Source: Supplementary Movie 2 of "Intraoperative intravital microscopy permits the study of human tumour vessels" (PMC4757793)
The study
The authors built a mobile epifluorescence microscope for the operating room and used it to film blood vessels in melanomas of living patients during surgery, before the tumour was removed.

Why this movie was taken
It is a representative observation of the tumour of Patient #2, a melanoma patient. The text cites this movie for observations made through the intact, thinned skin over a large nodular tumour, before any surgical manipulation. Single greyscale view, × 100 total magnification. The tracer is fluorescein, given into a peripheral vein; its fluorescence appears bright. Without dye, vessels can appear dark because haemoglobin in red blood cells absorbs light. The methods give acquisition at 20 frames per second, with breathing held for up to 30 s to steady the image. Brightness was adjusted during observations, so grey levels may not be comparable over time. Not stated: when dye was injected relative to this clip, playback speed, and scale (no bar visible in the frames supplied). Fine horizontal lines in the first frame look like a video artefact.

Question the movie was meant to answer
What do the tumour's vessels look like in undisturbed living tissue, and what, if anything, can be seen of blood or dye in them over time?

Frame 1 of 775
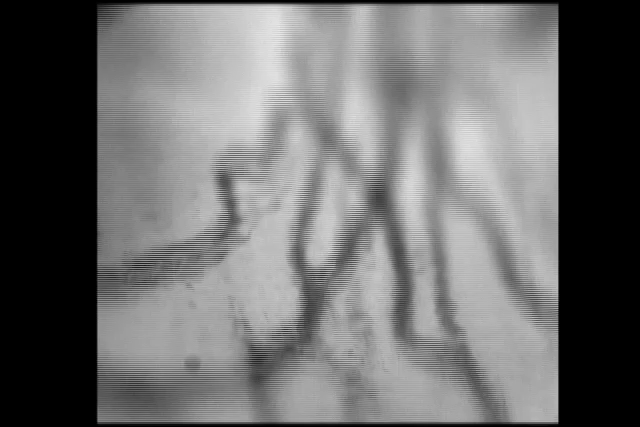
The vessels here are superficial ones in the thinned, intact skin over a large melanoma nodule, filled with red cells and still connected to the patient's circulation. Blood normally passes from arterioles through capillaries to venules, driven by the pressure difference along each path, while the endothelium holds back most plasma protein. Tumours, driven largely by VEGF, often build a less orderly bed, with tortuous, leaky vessels and flow that can slow, reverse or stop. Intravenous fluorescein tests this: dye arriving in a lumen shows that the vessel is perfused, and because the molecule is small, it soon leaks into the tissue.

At this moment the lumens are darker than the tissue, as expected where haemoglobin absorbs light. Either dye has not arrived, or earlier dye has already spread into the tissue and brightens the surroundings; one frame cannot separate these. The vessels branch and rejoin, enclosing a narrow island of tissue, and one neighbour bends sharply before widening, an irregularity that fits tumour-associated remodelling. Softer-edged vessels probably run deeper or out of focus, so some apparent junctions may be crossings. Dark lumens show that blood is present, not that it is moving; flow and its direction remain open.

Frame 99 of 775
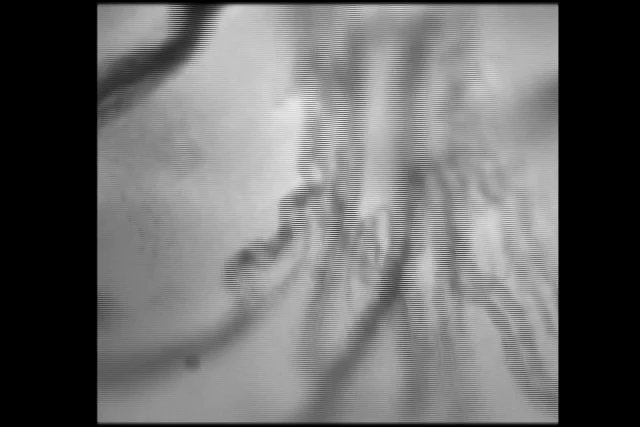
The whole piece of skin and tumour is being carried back and forth under the microscope, probably by breathing or by movement of the hand-held tissue or instrument, while its vessels keep their layout and stay dark. Because the vessels shift together and return to earlier positions, this is tissue motion, not vessel growth, constriction or blood flow; the comb-edged doubling is interlaced video catching fast movement. As different parts reach focus, probably because the nodule's surface is curved, the bed proves denser than it first looked: a serpentine vessel, a fine hairpin loop and thin winding branches lie beside wider trunks, a mixture of calibres consistent with a disordered tumour bed.

One correction: at its upper end the tissue island seems bounded partly by one vessel crossing another, so it may not be a true closed loop. Dark grains beside one branch may be pigment or surface material. No lumen brightens, so there is no sign of dye arriving, and flow remains unresolved.

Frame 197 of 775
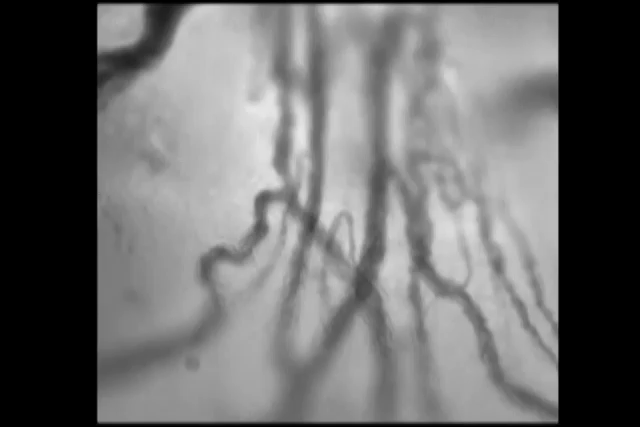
The tumour's vessels keep the same routes and stay full of red cells while the tissue makes a second large swing away and back, before slowing to a drift. The two swings bottom out about 88 frames apart, about 4.4 s if the movie plays at the 20 frames per second of acquisition. That is near 14 per minute, so breathing is a likelier cause than handling.

The upper bed shows that the central trunk gives off the vessel to its right at a sharp, inverted fork. The serpentine vessel continues as a paler diagonal segment, probably running a little deeper, which passes the straight vessel and reaches the central trunk. Both meeting points are darker than either vessel alone, as expected where two blood columns overlap and absorb twice, though a thick junction could also look dark.

Beside these trunks, thin vessels form hairpins and a small coiled tangle. Hairpins resemble the capillary loops of normal skin papillae, so some may be skin vessels rather than tumour-built; the tangle and uneven calibres fit tumour remodelling better.

No lumen brightens and no dye front appears. The blood columns look unbroken, which gives no marker for judging flow.

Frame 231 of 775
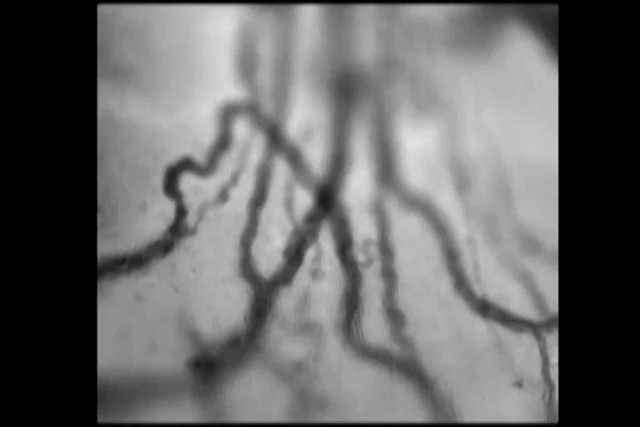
The tumour's vessels keep their routes and their red-cell filling: the tissue only wavers in place, then slides quickly to bring the lower part of the bed into focus. There the paler diagonal segment becomes as dark and sharp as its neighbours, so its paleness came largely from defocus, not from fewer red cells.

The diagonal now lines up with the right-hand limb below the central dark knot, and the central trunk with the left-hand limb. What looked like a trunk forking is therefore probably two vessels crossing, although a four-way connection would look similar. By contrast, the straight vessel and the left-hand limb do seem to merge at the bottom of the tissue island, into one wider trunk. That trunk reaches a dark spot beside a broad, blurred vessel, where it probably dives to join or cross it. Converging trunks would suit venular drainage, but direction is not visible.

A tiny curled vessel also appears between two trunks. No lumen brightens, and flow remains unresolved.

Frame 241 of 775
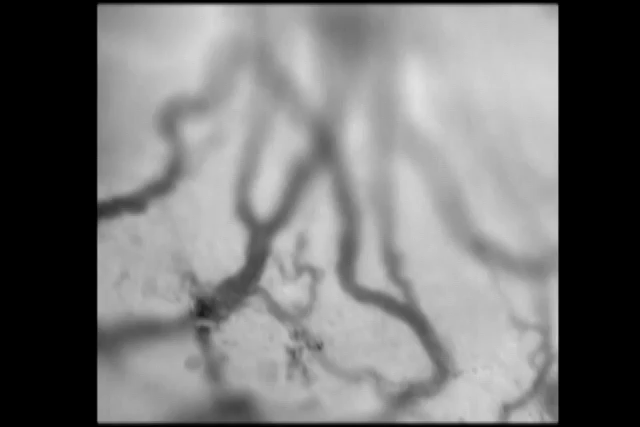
The tumour's vessels keep their routes and red-cell filling while the tissue slides and the focal plane shifts abruptly, blurring the upper bed and bringing finer, probably differently seated vessels into view. A thin branch now appears to leave the wide trunk just below the merger and, beside it, a narrow vessel folds through sharp angles. The branch runs past a cluster of dark grains toward the neighbouring trunk, which itself takes a thinner tributary and then bends sharply back. If both ends truly join, this is a small-calibre bridge between large vessels. Such abrupt calibre changes and folded paths fit tumour remodelling, where blood can bypass ordered capillaries, though overlap remains possible.

One correction: the dark spot at the trunk's end resolves into sharp grains, probably pigment or surface material, so its darkness is weak evidence that the trunk dives there.

The upper lumens pale through defocus, not emptying. No lumen brightens with dye, and flow remains unresolved.

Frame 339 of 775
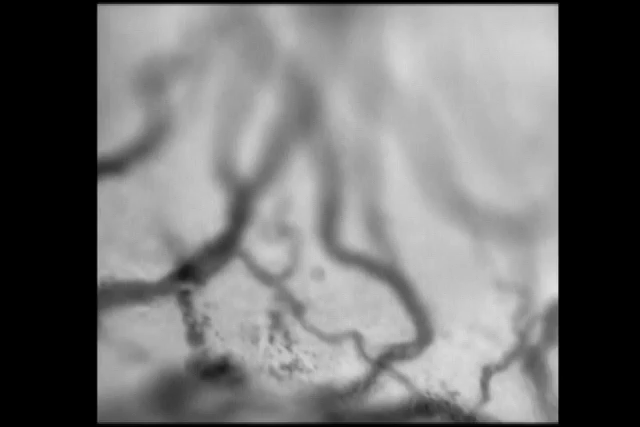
The tumour's vessels stay filled with red cells and keep their routes through another full swing. The tissue first slides further, bringing a new lower part of the bed into focus, then returns to the upper bed and comes down again to nearly the same place. The two low points are about 86 frames apart, almost exactly the earlier interval. Such regularity points to breathing, probably ventilator-driven, rather than hand movement, so the breath was apparently not being held here.

The vessel to the left of the grainy spot is now sharp and runs into the wide trunk at similar calibre, so the two probably form one continuous channel rather than the trunk diving away. The grains over this trunk sharpen at a different focus from the lumen beneath, which supports pigment or surface material outside the blood.

I correct the small "bridge" between trunks: the thin branch reaches the neighbouring trunk after a sharp kink but seems to continue past it as a finer vessel, so it may cross rather than join.

No lumen brightens, and the blood columns still give no usable marker of flow.

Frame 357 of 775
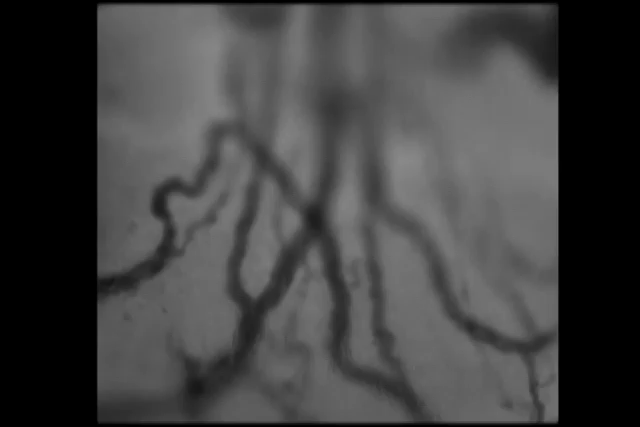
The tumour's vessels keep their routes and stay filled with red cells while the tissue rises from its low point on the next breathing swing, with small sideways jolts, and the upper bed comes back into view. Then, within two frames, the field darkens to about 60% of its brightness, tissue and lumens alike. Arriving dye should brighten lumens first, and leakage or clearance should not change everything so suddenly, so this is most likely a lighting or camera event.

The view adds a possible parallel route. The vessel right of the central trunk appears to divide, one limb sweeping outward and a slimmer, uneven one descending to meet the right-hand limb at its lower bend. If both ends truly join, blood has an alternative path around a long strip of tissue; redundant loops are common in tumour beds, though overlap could imitate them. Four distinct limbs again meet at the dark knot, lined up as two crossing vessels would be.

Flow remains unresolved, with no dye front or moving gap in the blood columns.

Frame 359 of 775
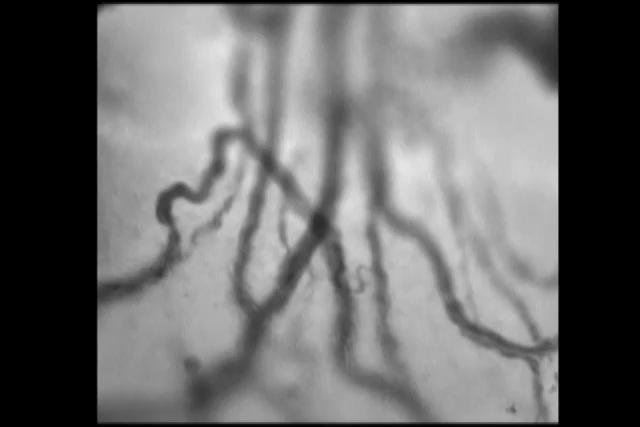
The tumour's vessels keep their routes and red-cell filling; what changes within two frames is the light level. Tissue and lumens brighten together, roughly in proportion, reversing the recent darkening, so this is most likely lighting or camera adjustment rather than dye arrival, which should reach lumens first and reduce their contrast with the tissue.

A small shift in position and focus sharpens the anatomy. The central trunk runs continuously into the left-hand limb, while the diagonal is paler on both sides of the compact dark knot, before darkening again in the right-hand limb. A deeper vessel passing beneath the trunk, with two blood columns absorbing at the overlap, explains this better than a four-way junction. The straight vessel likewise continues above the serpentine one through its own dark patch, so the top of the tissue island is probably also a crossing.

A tiny coiled vessel beside the right-hand limb is now distinct. Flow remains unresolved.

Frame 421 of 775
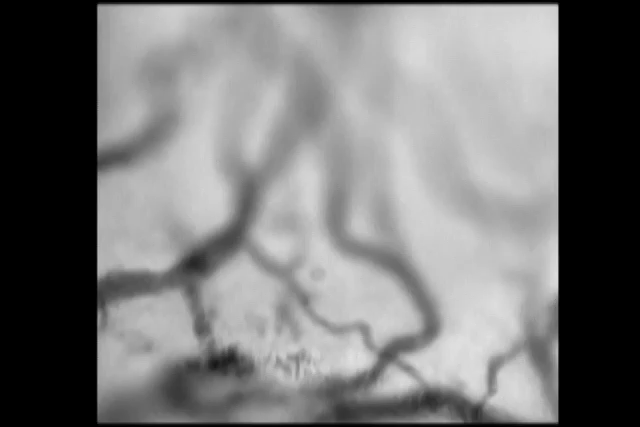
The tumour's vessels keep their routes and red-cell filling while the tissue first drifts slowly, then slides quickly, so that focus passes from the upper bed to a lower network. Before the slide, the serpentine vessel meets an uneven, beaded vessel at its upper bend, and both seem to feed into or drain from the diagonal. The fine hairpin sharpens while the diagonal softens, so it lies at a different depth and overlies or underlies it.

In the lower bed, the thin branch again leaves the wide trunk, kinks at the neighbouring trunk and continues as a finer vessel toward a broad, dark channel, supporting a crossing there. The neighbouring trunk itself doubles back toward this lower region, and the wide trunk gives off a short branch near the grains. Small vessels arising directly from much larger ones suit a poorly graded tumour bed, though normal venules also receive small tributaries.

No lumen brightens with dye, and flow remains unresolved.

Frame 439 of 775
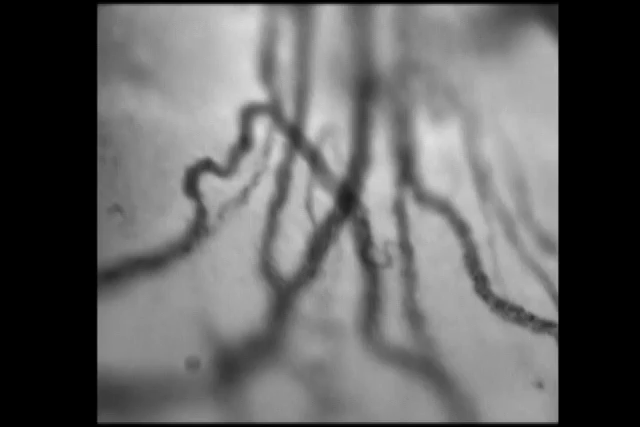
The tumour's vessels keep their routes and red-cell filling while the tissue drifts briefly at the low point of its swing, then slides fast, returning focus from the lower network to the upper bed. On the way, the narrow folded vessel appears to join the thin branch below the merger, so that branch probably serves a small convoluted microvessel rather than simply linking two trunks.

Farther right, the outward-sweeping limb curves into a trough, where another limb meets it and a fine vessel descends. The slimmer limb again meets the right-hand limb at its lower bend, strengthening the case for a parallel route. The beaded vessel runs from near the serpentine's upper bend toward its lower end, a possible bypass around the coils. Such redundant paths would let blood divide unevenly according to resistance, a common feature of tumour beds.

The outward limb looks mottled where sharpest. The mottling stays within the lumen, unlike the grains scattered in and around the tissue near the wide trunk, so surface pigment is a poor explanation. It may be uneven packing or clumping of red cells, or image processing; a pattern in one view does not show that cells move. The overall dimming again affects tissue and lumens together; there is no sign of dye arrival.

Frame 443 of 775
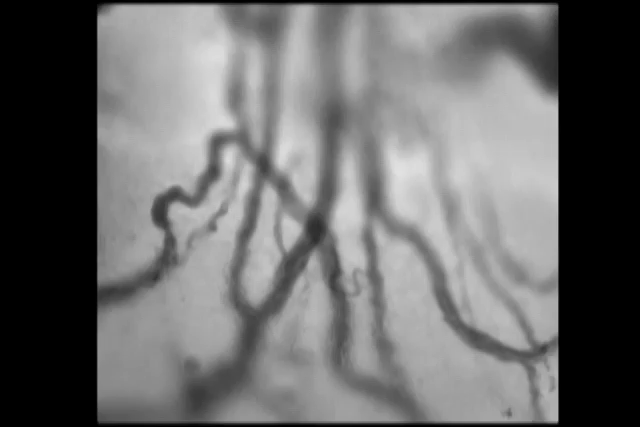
The tumour's vessels keep their routes and red-cell filling while the tissue slips a short way and focus dips toward the lower bed, then partly returns. The outward limb loses its mottling and looks smooth, while grains sharpen in and around the vessel below the serpentine, then fade. This does not settle what the mottling is: uneven red-cell packing would also vanish when the vessel leaves focus, just as surface grains or processing would. No pattern can be followed along the lumen, so it gives neither speed nor direction.

The tiny coil beside the right-hand limb now opens into an S that seems to start from that limb and turn toward the slimmer one. A fine curved vessel also spans from the diagonal to the left-hand limb. If their ends truly join, these are narrow, high-resistance links that would carry little blood beside the trunks; overlap remains possible. The descending branch at the outer trough is again visible, supporting a real junction.

No lumen brightens with dye, and flow remains unresolved.

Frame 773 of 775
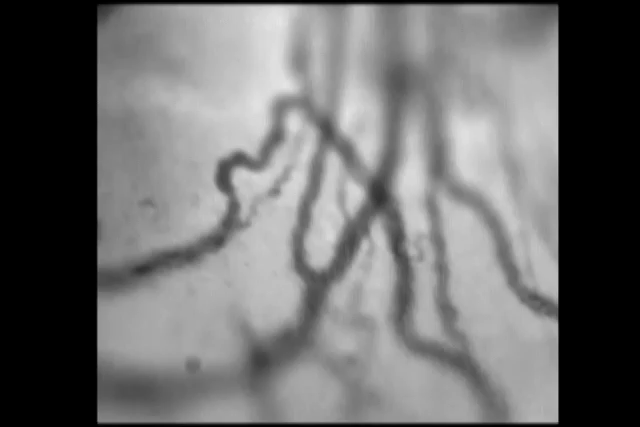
The tumour's vessels pass through nearly four more breathing swings and end with the same routes, calibres and dark red-cell filling. Each low point follows the last by about 86 frames, carrying the bed from upper to lower vessels and back. Smaller sideways jolts recur about every 23 frames, about 53 per minute at 20 frames per second, probably the heartbeat reaching the tissue. The limbs beside the tissue island and below the central knot keep their widths to within about a tenth, so there is no sign of sustained constriction, dilation or emptying. Pulsation smaller than this could be hidden by motion and focus.

The beaded vessel again reaches a small stub on the serpentine's lower limb, strengthening the case for a bypass around its coils. Its narrow, uneven lumen would probably carry little blood, since resistance rises steeply as calibre falls.

One correction: the fine curved vessel may not end at the left-hand limb, because a similar thread emerges on the limb's other side and descends, so it may pass across.

No lumen is brightened by dye. The disordered architecture is well supported, but red-cell filling and tissue motion alone do not show perfusion, so flow and its direction remain unresolved.

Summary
Blood enters a tumour's vessels from the patient's circulation and divides among paths according to pressure and resistance. VEGF-driven growth often makes such beds tortuous, leaky and unevenly perfused. Here, superficial vessels over the melanoma stay dark from frame 1 to frame 773, as expected of red-cell-filled lumens absorbing light. If the movie plays at the 20 frames per second of acquisition, that is about 39 s.

The whole bed swings rhythmically throughout, with low points about 86 frames apart (near frames 73, 161, 247, 333, 419, 503, 589, 675 and 761): about 4.3 s, or 14 per minute. Such regularity points to breathing, probably by ventilator, so the breath was apparently not held. Smaller sideways jolts about every 23 frames, near 53 per minute, are probably the heartbeat. At each high point the upper bed comes into focus, with a serpentine vessel, fine hairpins, a tangle and wide trunks (frames 111 and 197); at each low point a lower network does (frames 243 and 421). The same routes return each time, and two tracked limbs keep their widths to within about a tenth, so there is no sign of sustained constriction, dilation or emptying. A brief dimming at frame 357 affects tissue and lumens in proportion and is gone by frame 359, most likely a lighting or camera event. No lumen visibly fills with bright dye.

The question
The movie answers this partly. It clearly shows the form of undisturbed superficial vessels: tortuous, uneven in calibre, layered in depth and variably connected (frames 111, 231 and 421). That fits tumour remodelling, but without normal skin for comparison, and with overlying skin vessels possibly included, it does not prove it.

For contents over time, dark lumens indicate blood throughout, and their contrast with the tissue changes with focus rather than trending. In another patient's movie from this study, arriving dye turns some lumens brighter than tissue within about 100 frames; nothing similar happens here. In a later human sarcoma study, dye appeared in working vessels 10–15 s after injection and had leaked into the surrounding tissue by 5–6 min (PMC10130404). Dye may therefore not have been given yet, may not reach these vessels, or may have arrived earlier and leaked. Lack of flow is a real possibility, since up to half of the melanoma vessels filmed in patients by intravital microscopy were reported as not supporting it (PMC7925603). But changing mottling inside one lumen (frames 359–459) shows no consistent displacement along the vessel, so neither moving nor stopped blood can be claimed.

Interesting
1. A thin, beaded vessel runs beside the serpentine vessel and seems to rejoin it (frames 231 and 773). It could be a high-resistance bypass, its uneven wall perhaps reflecting patchy pericyte support, which goes with poor vascular function in melanoma xenografts (PMC5706333). The beading is fairly certain, the connections moderately so, and the pericyte idea is a guess. Depth-resolved angiography, then CD31 and pericyte staining of the excised tissue, would test both.

2. A tiny coil lies beside the right-hand limb (frames 359 and 443). It could be a sprouting or remodelled tumour microvessel, or a displaced capillary loop of normal skin. Its presence is fairly certain, its origin uncertain. Comparison with nearby normal skin and serial sections would help.

3. A thin branch leaves a wide trunk abruptly, receives a folded microvessel, then kinks at a neighbouring trunk and seems to continue past it toward a broad channel (frames 243 and 421). It is probably a tributary that crosses the trunk, but a small shunt is not excluded. Its course is clear; its far connection is uncertain. A timed dye bolus during a breath hold, with high-speed imaging, would show whether it carries blood, and in which direction.

